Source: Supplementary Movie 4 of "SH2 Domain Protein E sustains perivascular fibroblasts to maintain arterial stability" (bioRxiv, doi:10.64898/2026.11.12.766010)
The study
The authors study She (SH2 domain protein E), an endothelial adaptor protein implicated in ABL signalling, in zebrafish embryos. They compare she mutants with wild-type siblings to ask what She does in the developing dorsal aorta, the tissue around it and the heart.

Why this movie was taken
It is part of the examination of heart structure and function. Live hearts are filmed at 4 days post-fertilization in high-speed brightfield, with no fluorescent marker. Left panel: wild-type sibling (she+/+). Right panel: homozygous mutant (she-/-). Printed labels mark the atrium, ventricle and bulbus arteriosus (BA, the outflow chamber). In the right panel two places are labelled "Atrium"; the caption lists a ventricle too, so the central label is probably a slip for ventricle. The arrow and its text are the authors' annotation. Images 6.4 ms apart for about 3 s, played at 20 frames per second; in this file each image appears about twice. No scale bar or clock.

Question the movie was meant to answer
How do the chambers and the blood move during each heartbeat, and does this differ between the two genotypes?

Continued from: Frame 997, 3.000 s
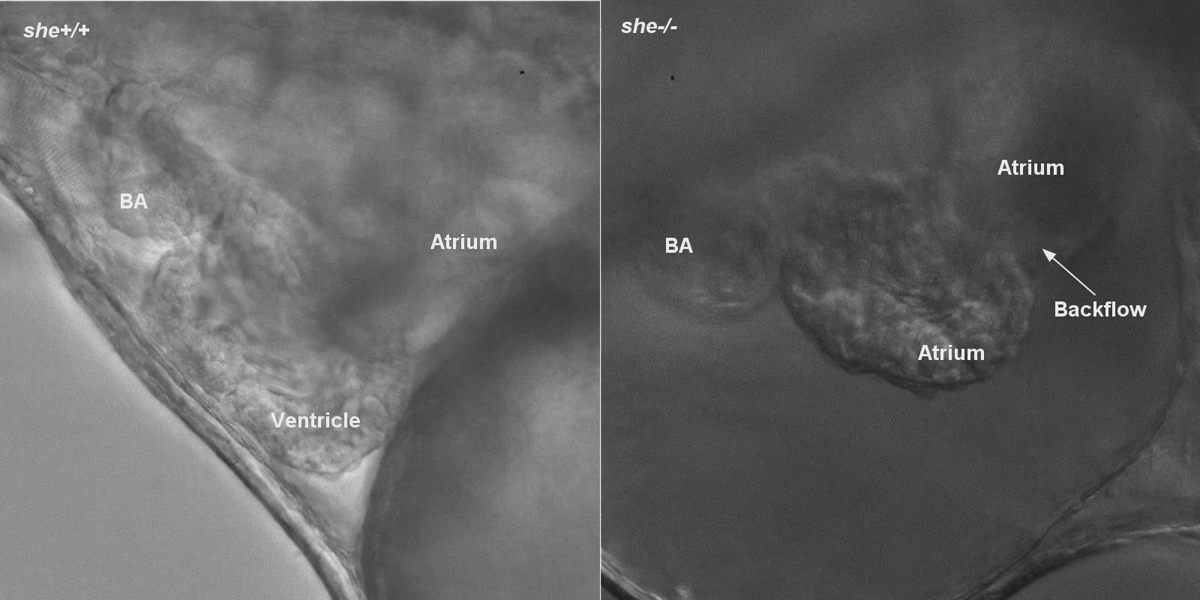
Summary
The zebrafish heart pumps in series: the atrium fills the ventricle, which ejects into the elastic BA. The wild-type sibling repeats this about every 0.38 s, roughly 160 beats per minute, in about eight nearly identical cycles. Erythrocytes pack its ventricle at 0.000 s, stream into the BA by 0.090 s and are nearly gone by 0.187 s, when the myocardium has pulled inward. The emptied chamber pauses while the atrium swells, then refills abruptly by about 0.37 s. The same sequence runs through to early refilling at 3.000 s.

The mutant heart beats slightly more slowly, about every 0.42 s or 145 beats per minute, with a different sequence of flow. An atrial jet fills the ventricle (0.10 to 0.19 s), blood streams into the BA (0.22 to 0.35 s), and then, while the chamber is still contracting, erythrocytes turn and run back toward the atrioventricular junction (0.34 to 0.47 s). This reversal recurs on every beat, and is under way when the movie begins and ends. The ventricle's width changes by only about a tenth, it never visibly clears, and the wide pericardial space, probably oedema, persists.

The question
The movie answers it for these two animals. Wild-type blood moves forward, with only a brief recoil of leftover cells near the outlet. Mutant blood goes forward and then back: near the outflow end, cells return roughly 60 to 85% of the distance they had advanced, compared with about a tenth or less in the sibling. These are distances, not volumes. Regurgitation into the atrium is strongly supported, because the reversed stream heads for the inlet while the ventricle narrows, and the junction and atrium darken with blood at the same moment. Single cells cannot be followed through the out-of-focus junction, and venous return may add to the darkening. One animal per genotype, in different orientation and focus, cannot show how typical this is or how She acts.

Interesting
First, the mutant inlet leaks mainly in mid to late contraction, after forward flow has begun. Regurgitation is normal before valves form (PMC2773122), but leaflets can be present by 72 hours (PMC8794269), so reflux at 4 days suggests immature or malformed leaflets, a stretched canal, or high outflow load pushing blood back through a weak valve. I am confident of the reversal, not of its cause; imaging labelled endocardium in the beating canal would separate the first two, and relieving outflow load would test the third. Endothelial rescue of she would show whether the defect begins there.

Second, in the wild type, leftover erythrocytes drift toward the apex before the atrial mass enters (1.834, 2.220 and 2.952 s). Ventricular relaxation may therefore draw in some blood before atrial contraction. I am fairly sure of the order, less of the cause; calcium imaging of both chambers with erythrocyte tracking would test it.

Third, a few cells near the mutant outlet drift back into the ventricle as it refills (about 0.55 to 0.65 s), which could mean a slight outflow leak or simply movement of the outlet with the wall. This is tentative; measuring flow at both valves would show how each stroke divides.

